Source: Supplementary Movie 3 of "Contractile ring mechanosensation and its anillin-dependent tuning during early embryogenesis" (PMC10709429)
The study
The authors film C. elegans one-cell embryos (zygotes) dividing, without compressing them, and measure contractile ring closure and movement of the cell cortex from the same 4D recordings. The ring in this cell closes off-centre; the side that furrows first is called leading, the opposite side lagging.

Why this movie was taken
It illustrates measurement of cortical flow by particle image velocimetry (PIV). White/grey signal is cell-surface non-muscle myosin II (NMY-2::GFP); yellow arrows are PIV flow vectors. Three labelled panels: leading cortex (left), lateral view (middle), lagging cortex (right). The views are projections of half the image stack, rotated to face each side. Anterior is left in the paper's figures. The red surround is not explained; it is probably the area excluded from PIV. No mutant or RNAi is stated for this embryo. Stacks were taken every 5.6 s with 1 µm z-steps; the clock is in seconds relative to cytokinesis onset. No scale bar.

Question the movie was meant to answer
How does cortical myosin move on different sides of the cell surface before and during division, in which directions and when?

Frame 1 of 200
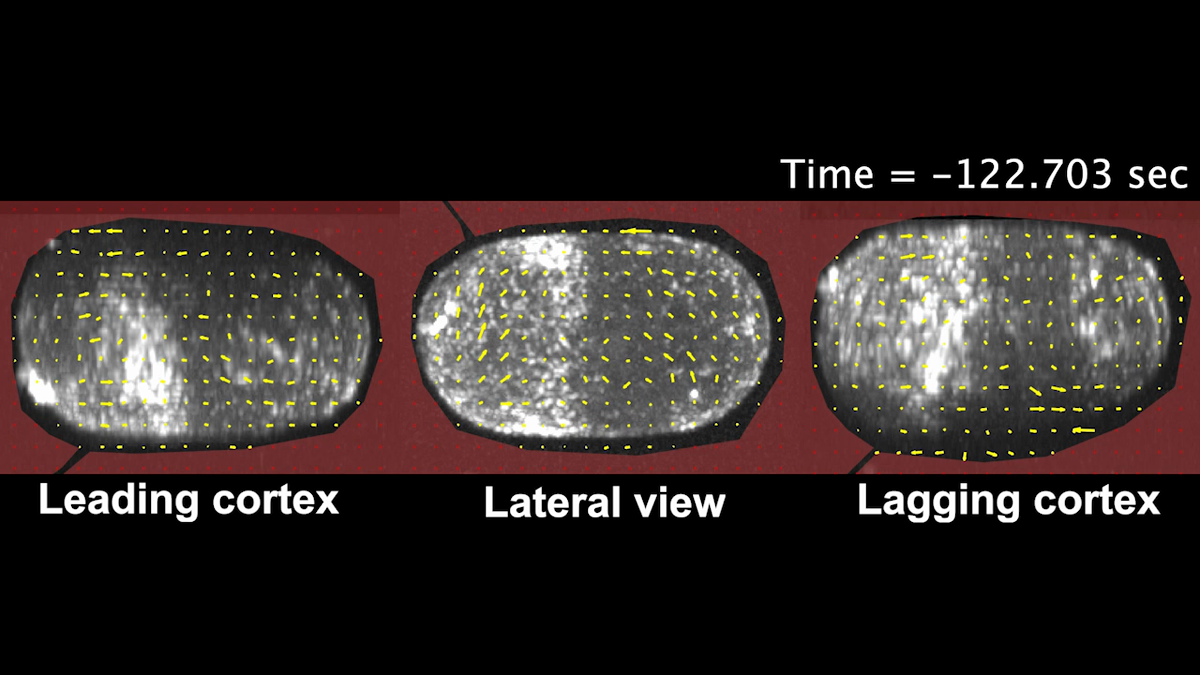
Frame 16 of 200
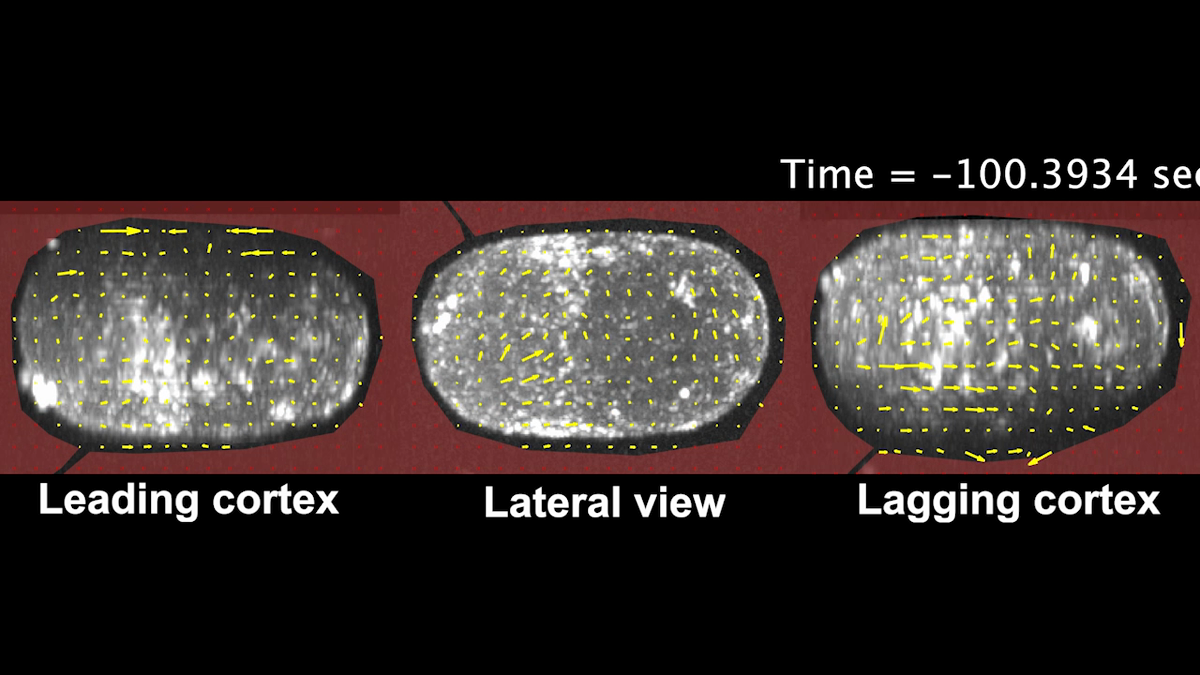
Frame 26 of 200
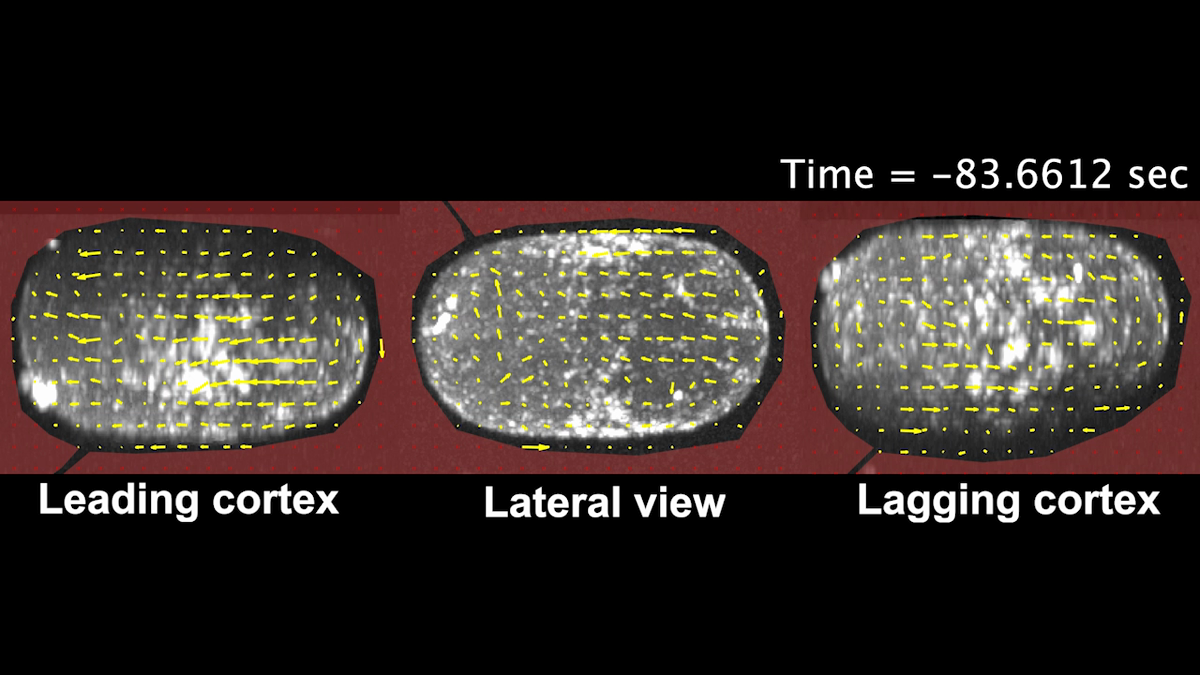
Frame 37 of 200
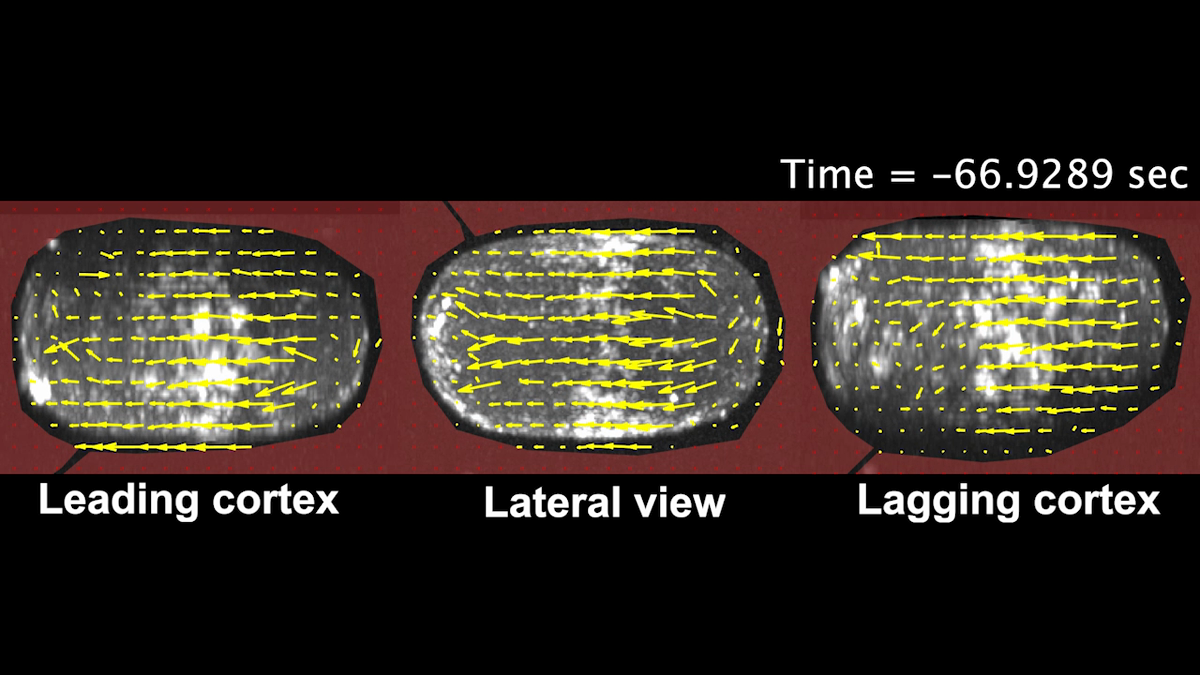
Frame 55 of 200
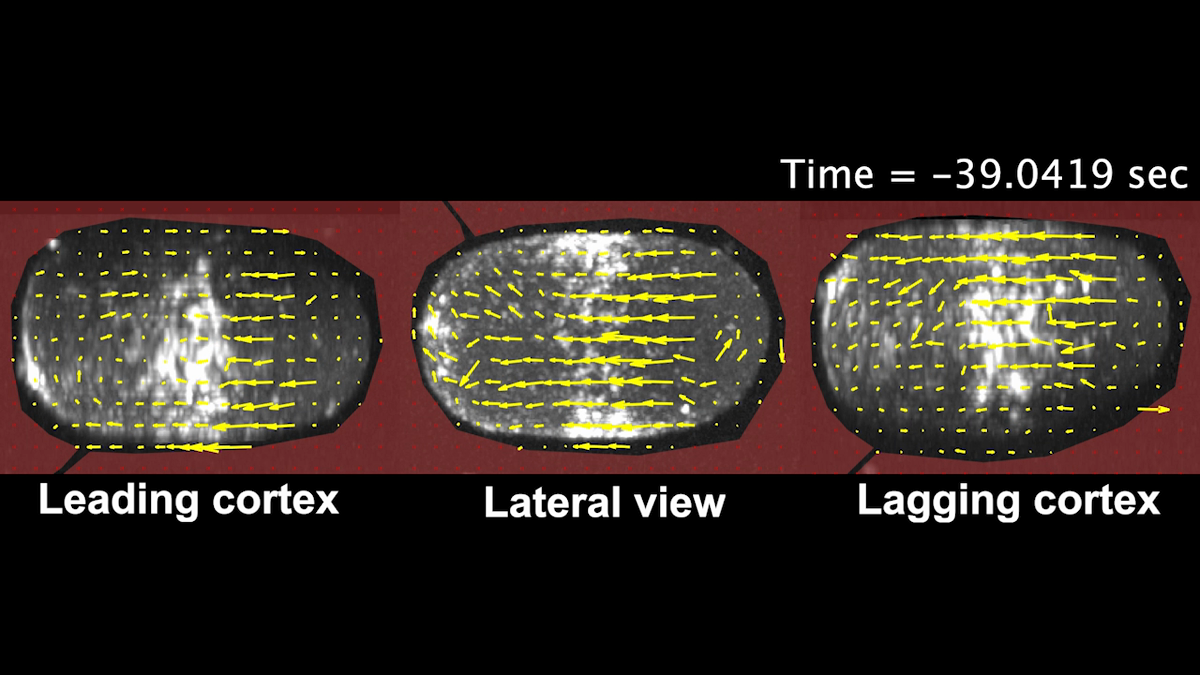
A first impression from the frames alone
Lagging cortex first flows the opposite way, and the faces differ before any band or furrow. Seen: lagging cortex flows posteriorly from about -106 to -89 s, meets opposing flow at -84 s, and is then overtaken by anterior-directed flow at -72 to -67 s. The leading face shows anterior-directed flow in its posterior half by -89 to -84 s without an equally coherent posterior phase. The future leading and lagging sides therefore differ some 90 s before onset. Inference: this could mark an early cue, such as off-centre spindle position, unequal polar relaxation or uneven inherited myosin, that predicts which side leads. Rolling of the embryo cannot give opposite axial flows, but a tilt of the projection or one embryo's chance history could.

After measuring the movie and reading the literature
Future leading side switches cortical flow slightly earlier
In the one dividing worm egg that could be tested, the front-half surface first drifts backward on both the future leading and lagging flanks, and the switch to forward flow comes about 11 seconds earlier on the leading flank, well before the furrow forms.

What the claim most needs, early flow in other embryos, could not be tested: none of the five other movies shows an independent normal embryo this early. Everything below is 1 of 1 embryo.

Before it divides, the worm zygote carries a myosin cap over its front half. The first reader saw the future lagging face flow backward while the leading face flowed forward, and suspected an early cue for the furrow side.

The backward flow on the lagging face is real. With arrows masked out, the anterior lagging cortex moves posteriorly from -114 to about -81 s, then reverses, in bright and dim strips alike. Two points need correcting. The reader compared the front half of one face with the back half of the other; matched back halves behave almost alike. And myosin structure is already there: a cap border from the first frame, and equatorial myosin rising by -100 to -89 s.

Movie 1, by eye the same embryo without arrows, shows that the two flanks start out alike. Until -89 s the front half drifts backward equally on both (0.76 and 0.82 px per stack). The drift ends at about -87 s on the leading flank, -84 s in the middle and -76 s on the lagging flank, leading first in 9 of 9 overlapping columns. The flank difference is within 0.41 px before -89 s and 1.4-1.8 px for three successive pairs. An outside spot barely moves and the vertical signature of a turning cell is absent.

Several results weaken this. Flank differences as large occur at -47, -42 and +8 s. On the lagging face the deep side is among the last to reverse, so the axis of the lag may not be the leading-lagging axis. Movie 3 suggests that the leading face also turns toward the ring early, but Movie 1 shows both flanks turning together near -14 s. Numerical matching of Movies 1 and 3 failed.

My reading is that the fading cap lets the front cortex slide back and division flow then takes over, reaching one flank first. The motion is measured; the cause is inference, and whether it predicts the leading side cannot be told.

The source paper's flow plots begin near -25 or -30. It favours spontaneous cortical inhomogeneity as the starting asymmetry and says zygotes lack a transversely off-centred spindle. The nearest opened paper, PMC9799973, covers front-back flow and not flank timing in the passages read. What is left as new is a two-stack lag in one embryo. The authors' 27 leading and 30 lagging flow data sets could test it, if they reach back to -100 s.

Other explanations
1. Chance local pulsing that happens to match the furrow side (about 50%). For: differences of 2 px or more at -47, -42, +8 s; one sign match has even odds. Against: three successive pairs, graded around the visible half.
2. Off-axis or tilted spindle, relaxation reaching one flank first (about 20%). For: smooth gradient. Against: the paper says zygotes lack a transversely off-centred spindle. Spindle not visible here.
3. Uneven equatorial myosin (about 10%). For: 82 vs 71 at -100 s. Against: 93 vs 90 at -89, 103 vs 110 at -78.
4. In-plane turn, tilt or drift (about 5%). For: a turn gives opposite axial shifts on the flanks. Against: checks.
5. PIV or projection artefact (under 5% for the lagging posterior phase; about 50% for the weak leading-face phase). For: dim, noisy leading view. Against: arrow-free measurement agrees for the lagging side.
6. Unlike quarters compared: a certain contributor to the reader's contrast.

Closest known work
Nearest opened: PMC9799973 (passages): Aurora A, ECT-2 and anterior-directed flows in cytokinesis. Same: anterior flow linked to posterior relaxation. Differs: A-P axis only; no leading-versus-lagging timing in the passages read.
PMC6063732 (passages): flow gradient and ring compression after anaphase. Differs: no early posterior drift or flank lag in passages read.
PMC6803361 (passages): NMY-2 PIV, converging longitudinal flows, rotation under load, polar caps before cytokinetic foci. Differs: averaged along A-P; no leading-side prediction in passages read.
PMC12013513 and PMC7546906: abstracts only, not opened.
Left as new: only the two-stack flank lag in flow reversal in one embryo.

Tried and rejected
Dim-cortex arrows as the cause: rejected for the lagging face. Stage drift and rigid turn: not supported. Uneven equatorial myosin: not supported. Numerical identity of Movies 1 and 3: failed (best r 0.39; 0.32 in a check, no time match; arrows and rescaling probably spoiled registration), so identity rests on matching cap, spots and time span. En-face angular profile: spoiled by neighbouring panels, not used. Earlier ring-directed switch on the leading side: dropped as support, since Movie 1 does not show it.

